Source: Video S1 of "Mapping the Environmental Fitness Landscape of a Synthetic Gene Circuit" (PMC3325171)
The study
The authors built a positive feedback (PF) gene circuit, integrated in the chromosome of budding yeast (Saccharomyces cerevisiae, haploid strain YPH500). The activator rtTA-MF, when bound by the inducer ATc, drives its own gene and a reporter, yEGFP::ZeoR, which is fluorescent and also protects against the antibiotic Zeocin. They ask how gene expression in single cells and their division rates relate to population growth.

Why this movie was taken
To follow individual cells and their lineages directly. Genetically identical PF cells, preinduced for 4 days, grow in a microfluidic chamber at 30 °C with a constant supply of medium at one intermediate inducer concentration (exact value not given in the caption). Single panel, overlay of phase contrast (apparently blue) and FITC-channel fluorescence (green, yEGFP::ZeoR). One image every 30 min; the caption says 2 days, the methods 3 days. Some frames of the file are repeats. No printed clock or scale bar visible.

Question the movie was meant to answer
How does reporter expression in individual cells and their descendants behave over time as they grow in a constant environment?

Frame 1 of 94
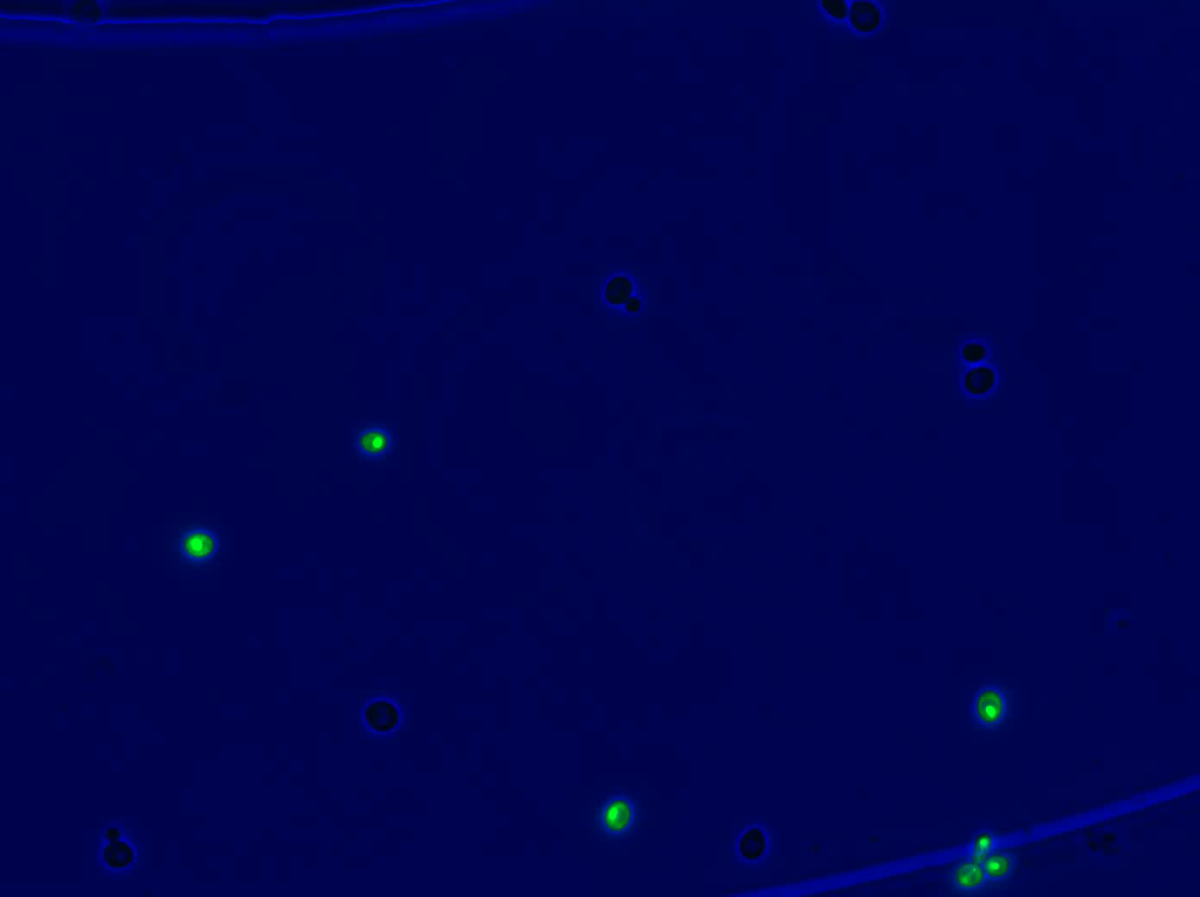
These budding yeast cells carry an identical circuit that can hold two states. When ATc binds rtTA, the activator switches on its own gene and yEGFP::ZeoR, so a cell with enough rtTA keeps making more, while a cell with little stays near basal expression. Stable rtTA and reporter are lost mainly by dilution as cells grow, and mother and bud share cytoplasm, so a state can pass down a lineage until random fluctuations flip it. High activator also carries a cost: in yeast, strong rtTA activation domains can slow growth, probably by tying up transcription machinery. The movie therefore tests both how long each state is remembered and how fast its carriers divide.

After four days of preinduction, the founders are already split. Four isolated cells and a cluster of three at the chamber wall are strongly fluorescent, while the others show no detectable reporter, with no obvious intermediates. Within ON cells the signal is uneven, with a brighter spot that could be reporter concentrated in the nucleus, though nothing here marks that compartment. Several OFF cells carry buds or sit as mother-daughter pairs, so they are cycling; the four isolated ON cells are unbudded. That fits slower division in ON cells, but one frame and so few cells cannot establish it.

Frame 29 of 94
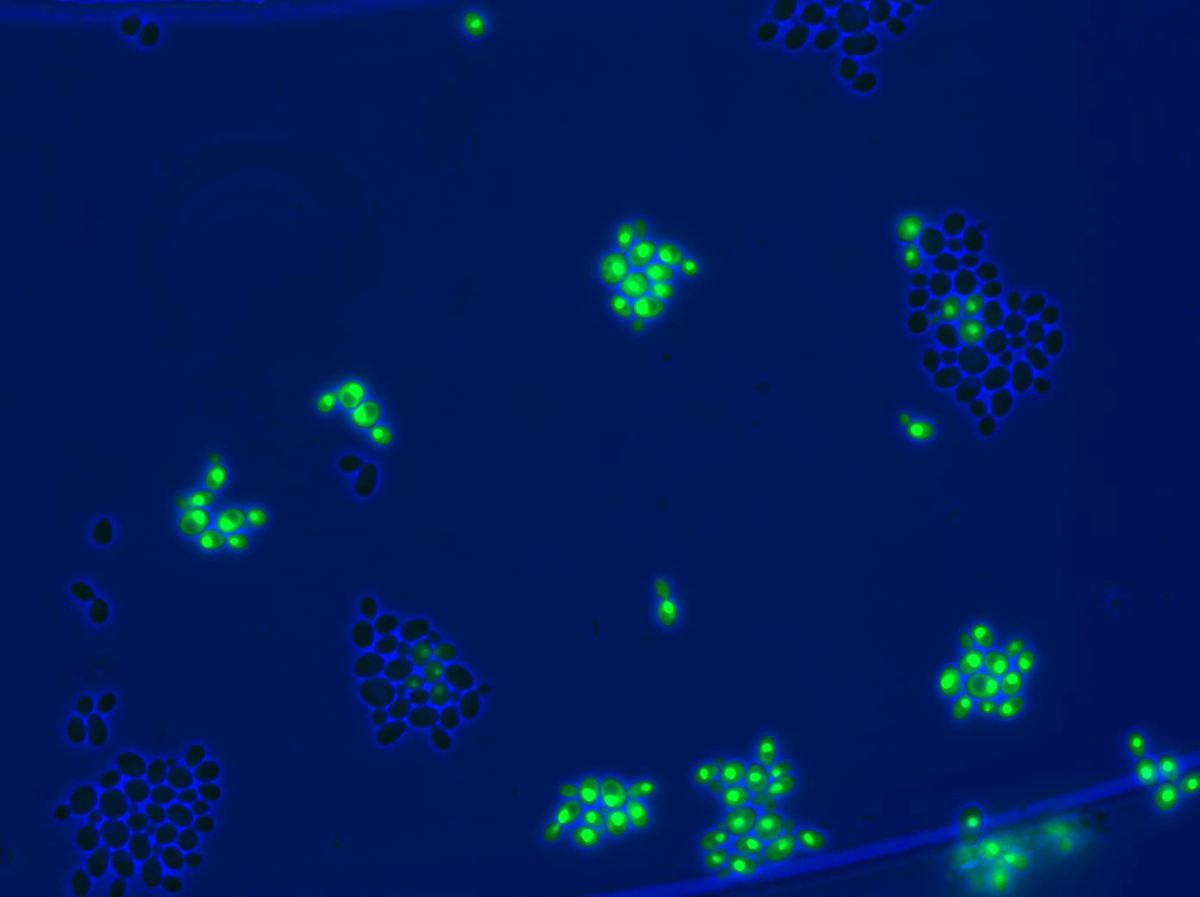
The ON state is proving heritable, while OFF lineages keep falling into it. Every descendant still attached to the four isolated ON founders is fluorescent, so resynthesis of rtTA is keeping up with dilution. Two OFF founders turned ON early, at about 1 h and 4.5 h, with mother and daughters brightening together. Their shared ancestor probably carried rtTA past threshold before division, and reporter accumulation made this visible only later. The reporter gathers in one round spot per cell that young buds lack and acquire as they enlarge, as expected if it is nuclear; a Ble-GFP fusion is nuclear in an alga [PMC3427385]. Small groups of adjacent cells are now lighting up inside two other OFF colonies, probably kin, and their dimmer signal suggests an intermediate stage of activation. The background also brightened midway, so I compare cells only with their neighbours. I see no ON cell turning OFF.

In the first hours, ON founders start a new bud roughly every 2 to 2.5 h and OFF founders every 1.5 to 2 h, which supports a modest cost of activation. Final counts, roughly 4 to 14 cells per ON founder against about 30 from one OFF founder nearby, probably exaggerate it, because several ON daughters, and at least one OFF daughter, detached and left. I leave the large OFF colony with ON cells at its edge out of this comparison, because loose cells joined it.

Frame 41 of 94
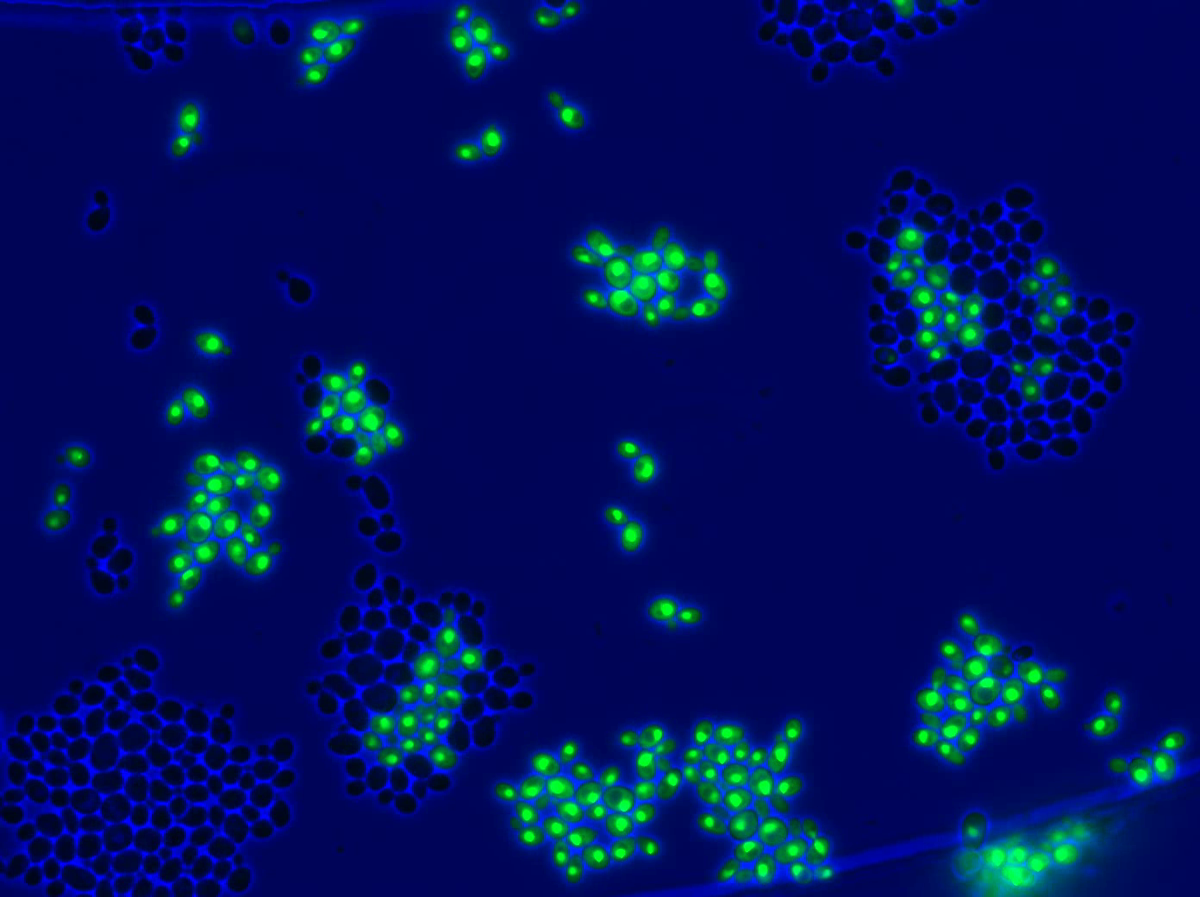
The feedback loop is completing in the cells I called intermediate: the dim group inside the lower OFF colony brightens progressively and grows from about five cells to roughly fifteen, now close to established ON cells. Each step of rtTA synthesis probably outpaces dilution. The rise was well underway before the background darkened, so it is not a display effect. Enlargement could reflect division of activated cells, more kin becoming visible, or both.

Switching remains independent between lineages. In the OFF colony farther right, separate new patches light up apart from the older one, and a few free-floating OFF cells brighten too. Yet the largest OFF colony has expanded to about 100 visible cells with none detectably ON, arguing against a chamber-wide trigger.

In the ON colony near the wall, a mother and the daughter beside it lose nearly all reporter within half an hour, at about 15 h, leaving a bright speck in each while their neighbours stay bright. Dilution would need several divisions, so leakage through damaged membranes is likelier than switching OFF. The daughter stays dark and does not grow. Dark cells now bordering another ON colony arrived from outside; I see no clear reversal.

ON colonies also grew roughly 1.5- to 3-fold, so this interval alone does not show a clear growth cost, especially with cells drifting and joining colonies.

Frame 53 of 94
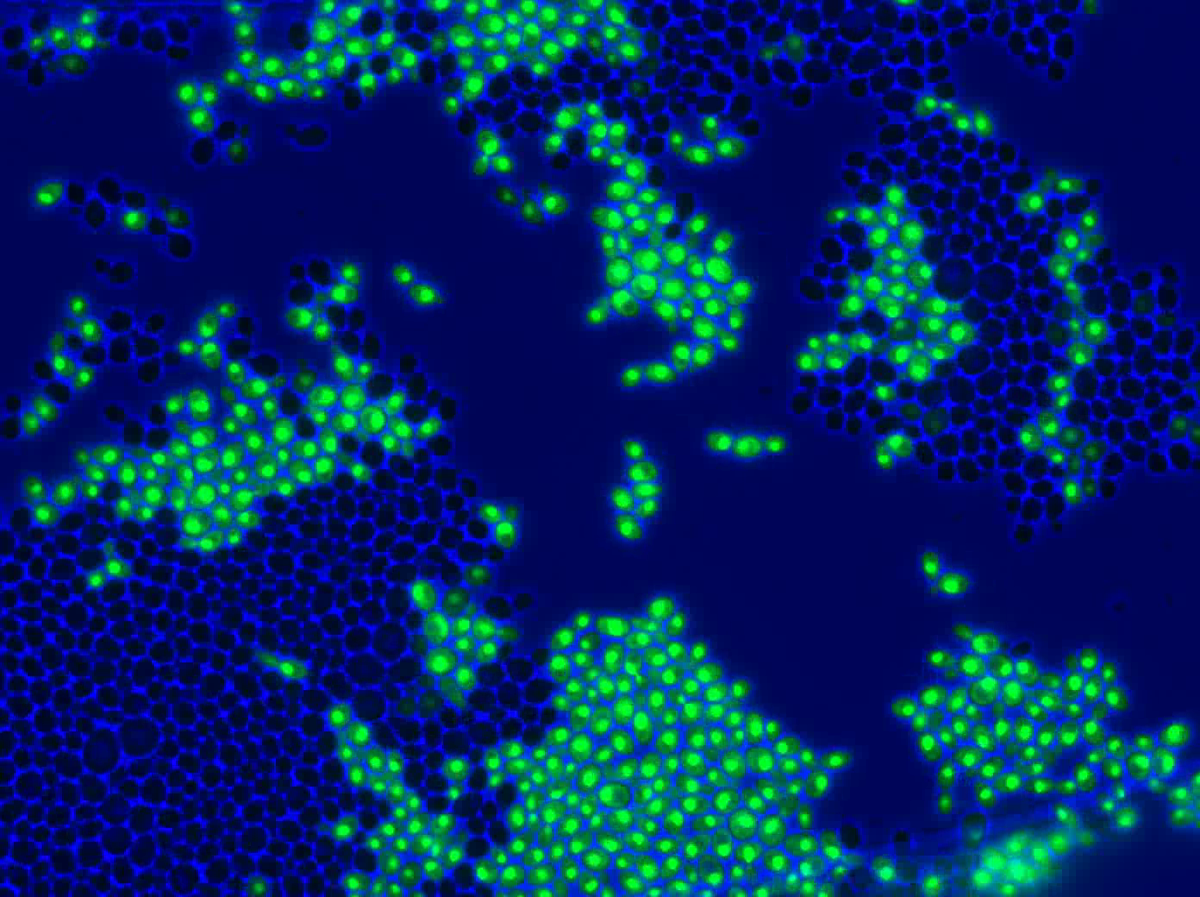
Each cell is keeping its own expression state even as growth packs ON and OFF lineages together. The lower OFF colony fuses with the large OFF colony, and their expansion shoves two ON colonies into a continuous band. OFF cells along these new borders mostly stay dark despite touching ON neighbours, as expected if rtTA acts only inside the cell that makes it and passes only to its buds.

The activated group in the lower OFF colony breaks into two patches as dark cells come to lie between them. Both stay fluorescent, so dividing and being pushed apart does not erase the state. The ON pair now inside the large OFF territory was probably carried from one of these patches, not newly switched. Adjacency is therefore becoming a weaker guide to kinship. At the large OFF colony's outer edge, a dim pair brightens steadily over about 3 h, though it may have arrived from outside.

The damaged mother in the ON colony near the wall rebuilds bright reporter from a small spot over several hours, while its daughter stays dark. It therefore survived, and either kept enough rtTA to restart the loop or regained it. In the right-hand OFF colony, two adjacent OFF cells swell well beyond their neighbours without an obvious bud.

Faint cells beside some patches could be activating or diluting their reporter. ON colonies roughly double or more, but mergers and immigration still prevent a fair growth comparison with OFF cells.

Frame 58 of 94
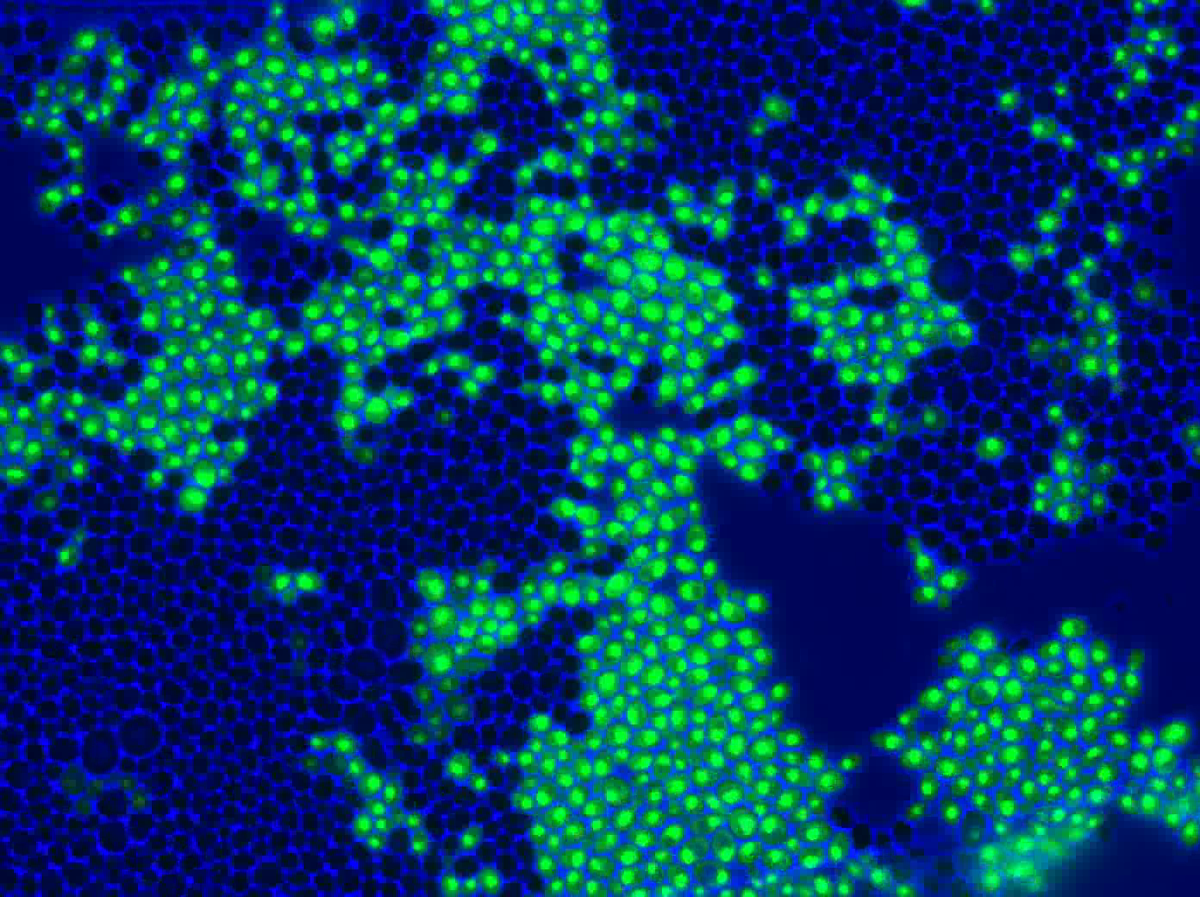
Continued division is turning separate lineages into one crowded sheet, and most of the gap between colonies closes. The upper ON colony and the left ON-OFF group meet first, then the lower ON colony pushes up to join them. Cells drifting or pushed in from outside probably add to the filling. Through this shoving, ON groups stay bright even where dark cells split them, so the circuit's memory does not depend on keeping kin together. Several unusually large cells, both ON and OFF, barely move while smaller neighbours stream past. The two OFF giants in the right-hand colony are still widening with no obvious bud, so they are probably cells that stopped dividing but kept growing, and are becoming wedged under the chamber ceiling.

Deep in the largest OFF colony, a few neighbouring cells become faintly fluorescent, surrounded by dark cells. New activation of kin is likelier there than immigration, so this colony's resistance to switching was probably only a matter of time. The dim cells beside the central ON patches have not clearly brightened or faded, leaving activation versus dilution unresolved.

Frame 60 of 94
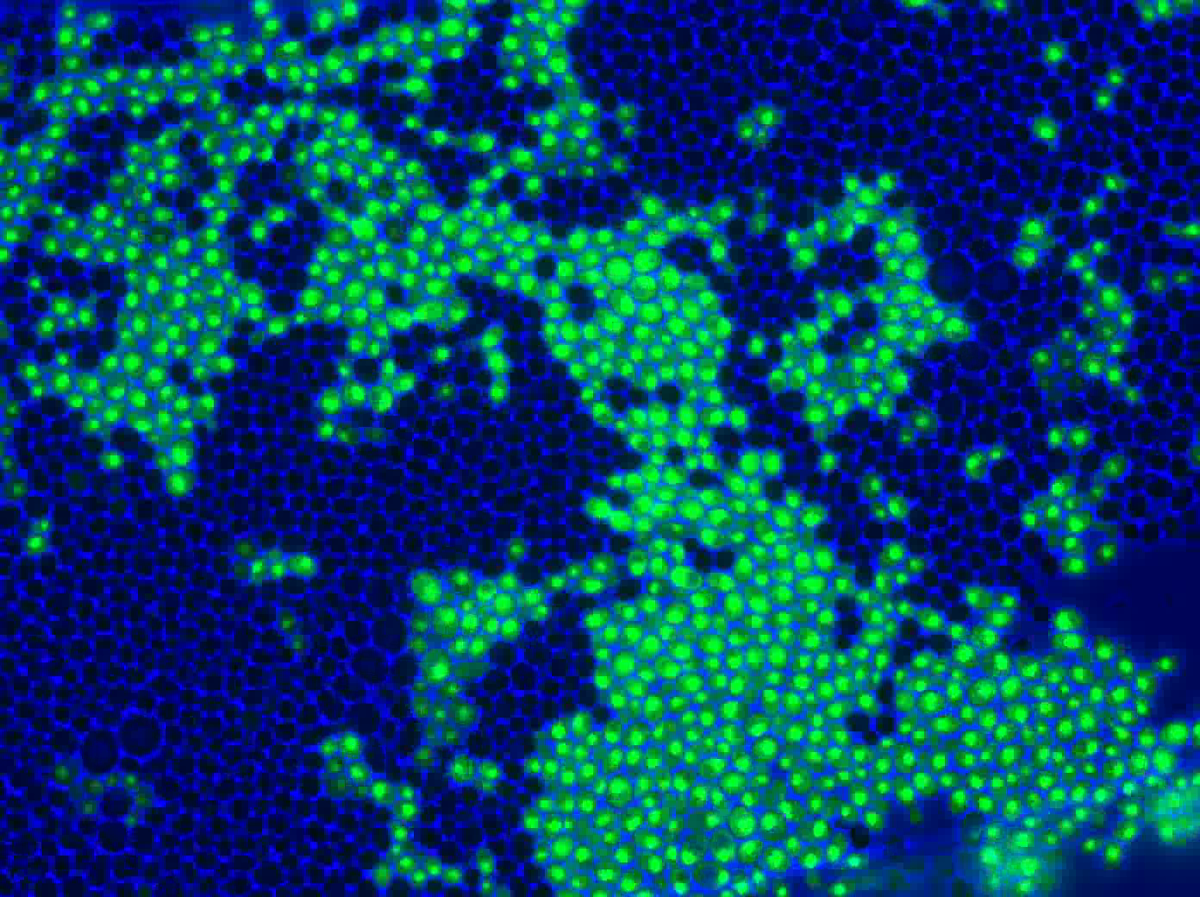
The sheet is now close to confluence, and growth throughout it is being released into the last open spaces. Within about an hour, the central ON colony spreads across the gap and merges with the ON colony near the wall. OFF and ON cells above it are pushed down into the same space, while cells also fill the opening at the far left. Those gaps are small relative to the whole population, so modest division across the sheet could fill them. The advance of ON cells therefore does not show that they divide faster, or that OFF cells switched.

Dark cells caught along the new ON-ON seams stay dark, and transported ON cells stay bright, so close packing does not visibly alter either state. The isolated ON pair in OFF territory is now a short row including dimmer cells, perhaps progeny or activating kin. The faint group deep in that colony persists but remains dim. That argues against a passing flicker, but does not show that its feedback loop has locked in.

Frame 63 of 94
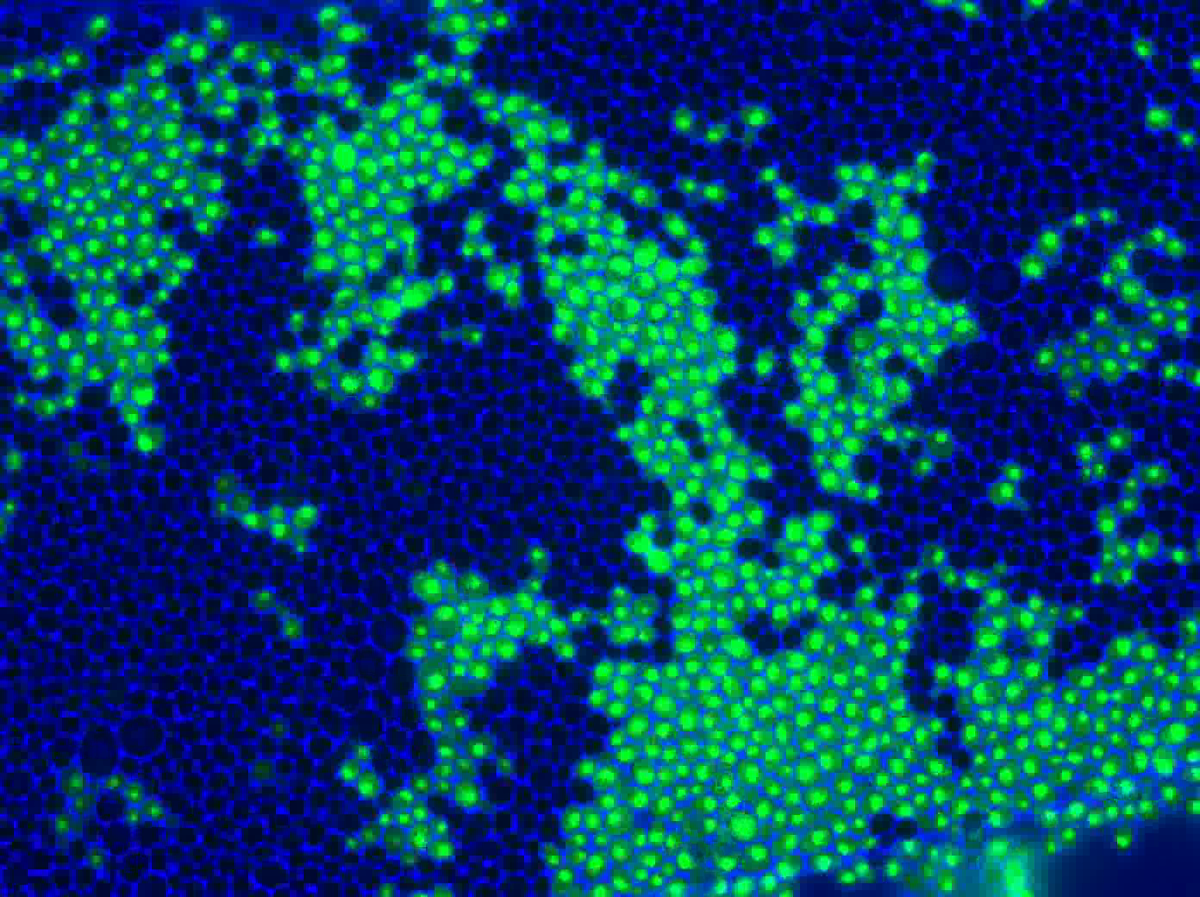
Division no longer has empty space to fill, so it now drives flow through the packed yeast sheet. The last gap on the right closes early in the interval, and afterwards whole patches shear. The upper-left ON groups move upward while OFF cells wedge between them, the central ON column narrows and lengthens, and dark cells are drawn in a file into the lower ON mass. Some cells leave the field at its edges, so patch area reflects pressure and escape routes as well as division rate. The oversized cells, both in the lower OFF territory and beside the right ON patch, hold position while neighbours stream past, which supports wedging.

Expression state still travels with the cell. Inside the large OFF colony, the isolated row gains brighter cells, a faint pair nearby brightens, and the deeper faint group brightens slightly. Positive feedback is probably taking hold there, though slowly. I see no clear ON-to-OFF reversal, but flow and half-hour sampling make single lineages hard to follow.

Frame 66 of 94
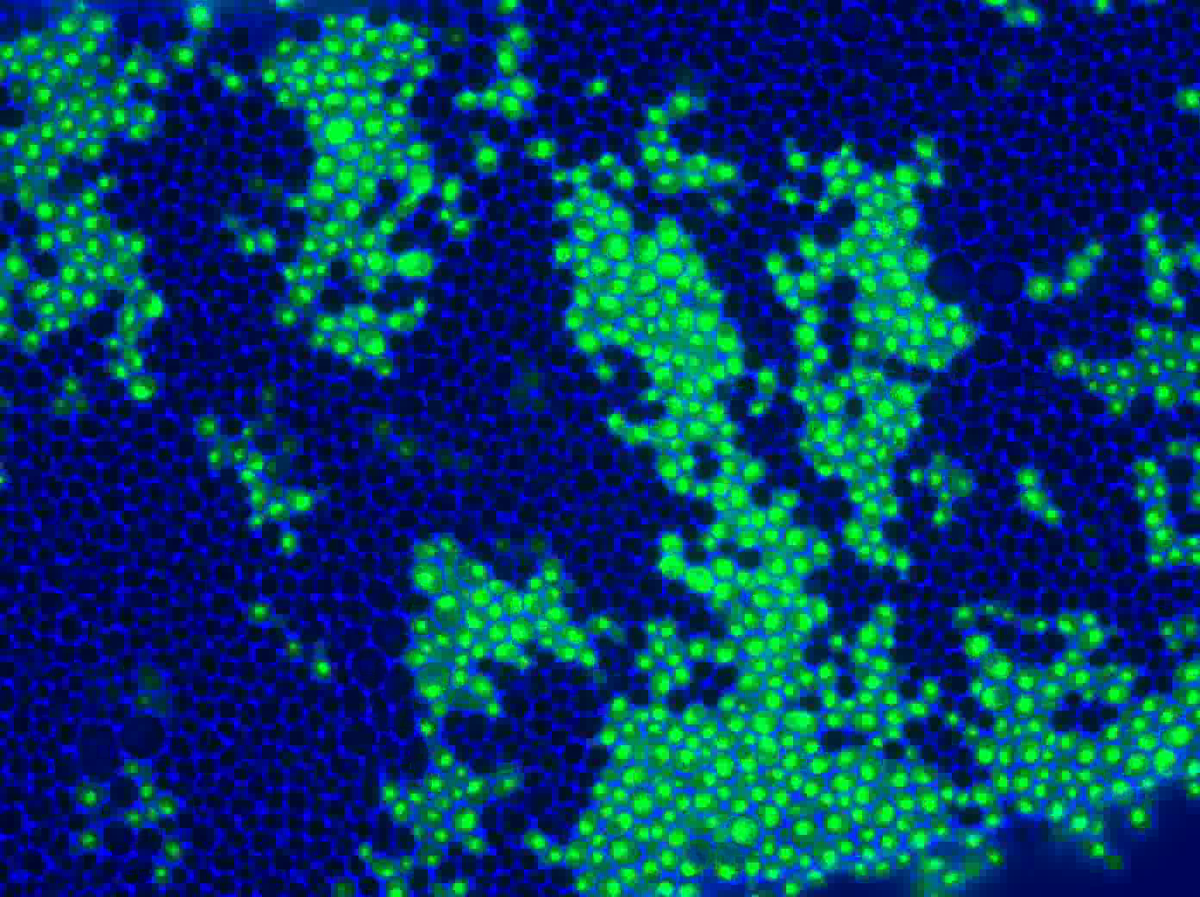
Growth pressure is now breaking ON families apart, with OFF cells doing most of the wedging. The ON bridge between the upper-left and central groups thins, then separates as dark cells press upward from the large OFF colony, while other dark cells spread into the lower ON mass from its right side. Faster OFF division would produce this, but so would outflow: upper-left ON cells leave at the edge, and a hazy, out-of-focus ON clump beside the open space at the bottom is gone by the end, probably swept away. Stranded ON cells stay bright, so scattering a lineage does not erase its memory.

Inside the large OFF colony, the isolated row gains cells, and several new, very dim cells appear in scattered places. They have no bright neighbours to come from, so independent, early activation is likelier than dilution of ON cells. The deeper faint group is stretched into a string separated by dark cells, yet remains fluorescent, strengthening the case that its feedback is holding.

